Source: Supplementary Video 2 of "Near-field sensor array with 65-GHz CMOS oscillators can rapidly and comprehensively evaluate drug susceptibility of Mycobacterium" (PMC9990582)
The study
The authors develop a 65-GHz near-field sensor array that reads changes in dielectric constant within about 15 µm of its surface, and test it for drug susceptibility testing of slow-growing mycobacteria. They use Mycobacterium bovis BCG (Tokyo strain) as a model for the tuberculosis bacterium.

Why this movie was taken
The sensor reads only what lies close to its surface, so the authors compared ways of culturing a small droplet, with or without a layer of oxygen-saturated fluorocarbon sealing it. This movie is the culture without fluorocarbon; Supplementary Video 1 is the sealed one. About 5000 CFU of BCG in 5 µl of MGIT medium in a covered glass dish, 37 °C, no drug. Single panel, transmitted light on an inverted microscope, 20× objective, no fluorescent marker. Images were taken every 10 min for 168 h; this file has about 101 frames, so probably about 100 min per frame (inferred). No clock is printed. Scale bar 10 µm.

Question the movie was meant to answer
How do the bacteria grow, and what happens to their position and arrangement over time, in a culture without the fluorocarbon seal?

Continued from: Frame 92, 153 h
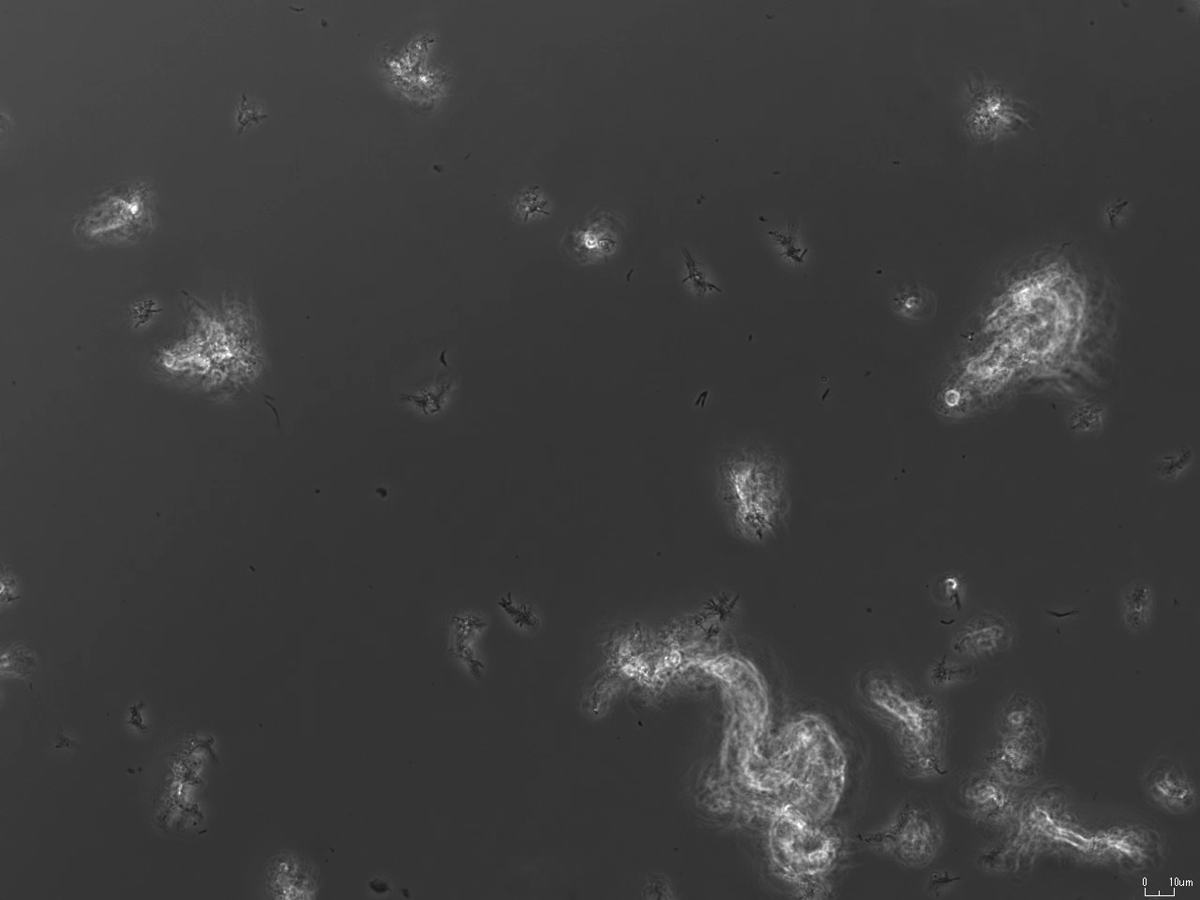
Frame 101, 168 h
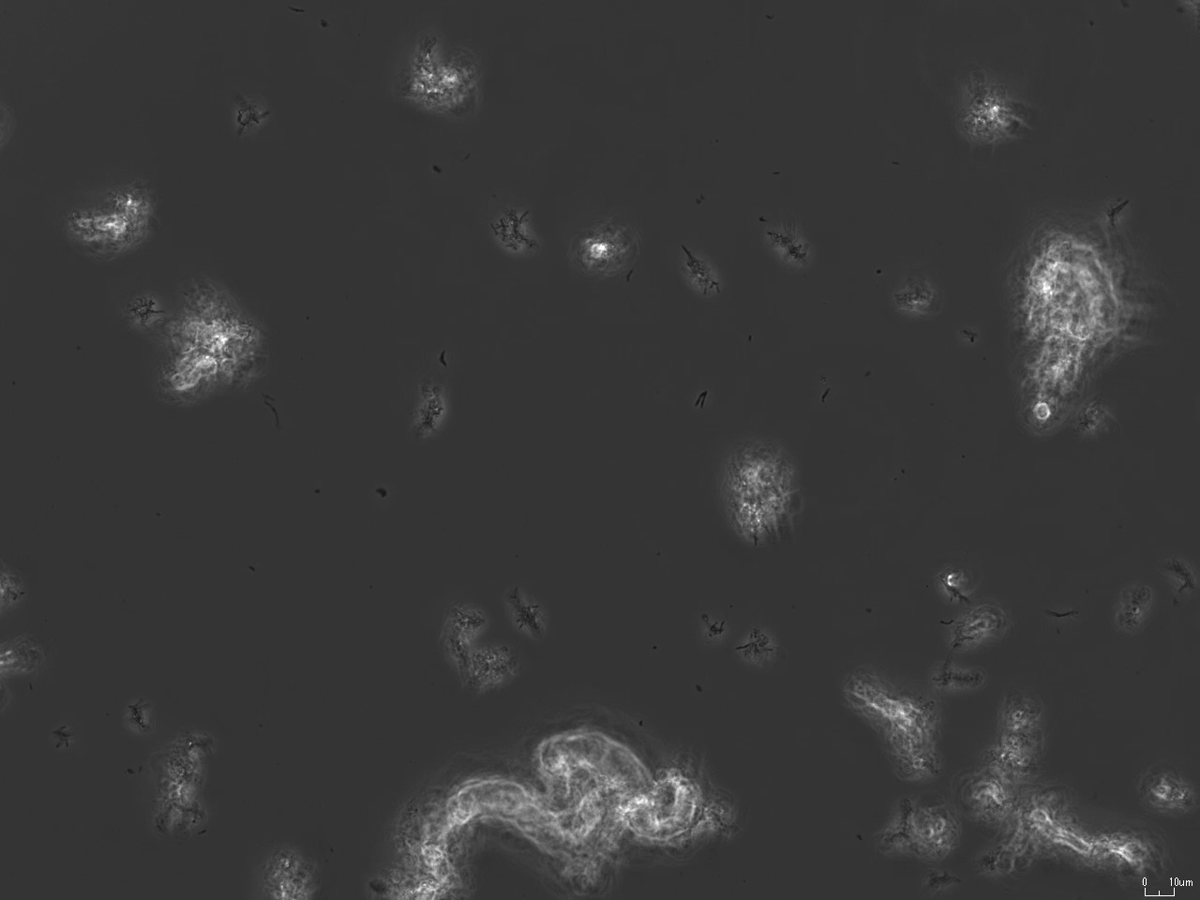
By 168 h, BCG still grows as cohesive clumps, but the largest is tossed around as one body. The looped aggregate held its place until 163 h, then travelled roughly 80 µm and turned nearly 90° by 165 h, swinging partly back by 166 h with its folds largely intact. That speed and reversal rule out growth and fit weak flow acting on a poorly anchored mass. Part of it now lies outside the view, so its length cannot be compared.

Its contacts also proved weak. Two small rosettes remain where it had rested; they are probably the two it came to lie against, one of them nudged aside, so it left neighbours behind without taking them along. It lay over a curved group at 165 h, and when it moved off by 166 h a new clump sat beside that group, probably torn from it. The large aggregate with a rounded, refractile tip pivoted about 30° between 156 and 158 h and carried the tip with it. The central clump broadened in place, while several anchored rods barely changed. Growth therefore continues without the seal, but large clumps do not hold a stable position.

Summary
BCG is a non-motile rod with a waxy envelope. Growth enlarges its clumps, while settling, adhesion and probably weak flow set where they lie. At 0 h, sparse rods and small clumps sat at several depths; distinct objects rose from about 45 to 120 within 2 h by settling and sharper focus, too fast for division. By 44 h multiplication was clear: rods had become end-to-end pairs and V- or Y-shaped groups, and clumps had spread. Daughters mostly stayed attached, so separate objects fell to about 75 by 168 h while the area they covered grew about sixfold from 22 h.

Separate clumps also collided. Some contacts held, as between two small groups at 47 h and a refractile group that joined the opposite aggregate's tip at 124 h; others failed, as when one of the two central clumps was carried off between 66 and 69 h. The looped aggregate's projected area doubled about every 29 h, and it lengthened from about 20 to 58 µm by 87 h, 100 µm by 131 h and about 120 µm by 153 h. Clumps slid and turned in jumps, at first small ones and later the largest, which moved about 85 µm between 146 and 150 h and about 80 µm between 163 and 165 h. Several single rods barely changed.

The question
This movie answers the question partly. Growth is clear: BCG expands slowly as cohesive clumps, shown by comparing 0, 44, 87, 131 and 168 h. Horizontal position is also clear: clumps drift, rotate, merge and split, especially at 66–69, 82–84, 126–128, 133–134, 146–150 and 163–165 h, whereas many single rods stay put. Local amount therefore reflects transport as well as growth, which would complicate a fixed sensor's reading.

The sealed culture (Video 1) behaves differently. After 67 h, clumps there mostly enlarged in place until neighbours met and linked: in about 0.6% of 100-min steps did a clump vacate over 40% of its own footprint, against about 7% here. The seal therefore goes with stability, but this is one movie of each, and the sealed field began denser and ended about half covered against a fifth here, so crowding may help hold clumps. Height is unresolved: blur at 109 h suggested that one arm had lifted, it had refocused by 113 h, and one focal plane cannot show what lies beyond 15 µm.

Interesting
Some rods barely changed for over 100 h beside enlarging clumps; the thin curved pair is recognisable from 22 to 168 h. They could be dead, dormant or slowed by isolation. I am confident of the difference, not its cause. Viability dyes, a growth-incorporated cell-wall label and transfer to fresh medium would separate these.

Larger clumps seem to hold position less well: over 22 h in the second half, under a quarter of the smallest objects but over half of those above 150 µm² had shifted by more than 6 µm. Growth and merging also shift a clump's centre, so I am only fairly sure of the trend. Tall clumps may catch more flow per area of contact, or their outer cells may adhere less. The background light falls by about two-thirds here but stays steady under the seal, as if the open drop's surface were changing shape, perhaps by evaporation, which could drive flow. Tracer beads, drop-profile imaging and confocal height measurements would test this.

The looped aggregate bends and folds yet keeps its S shape during large displacements, with lengthwise bands by 153 h. This could be cord-like alignment, with growth stress or flow folding a cohesive bundle. I am moderately confident of cohesion, tentative about cording. Fluorescent BCG in 3D, with different detergent levels or altered envelope lipids, would test it.

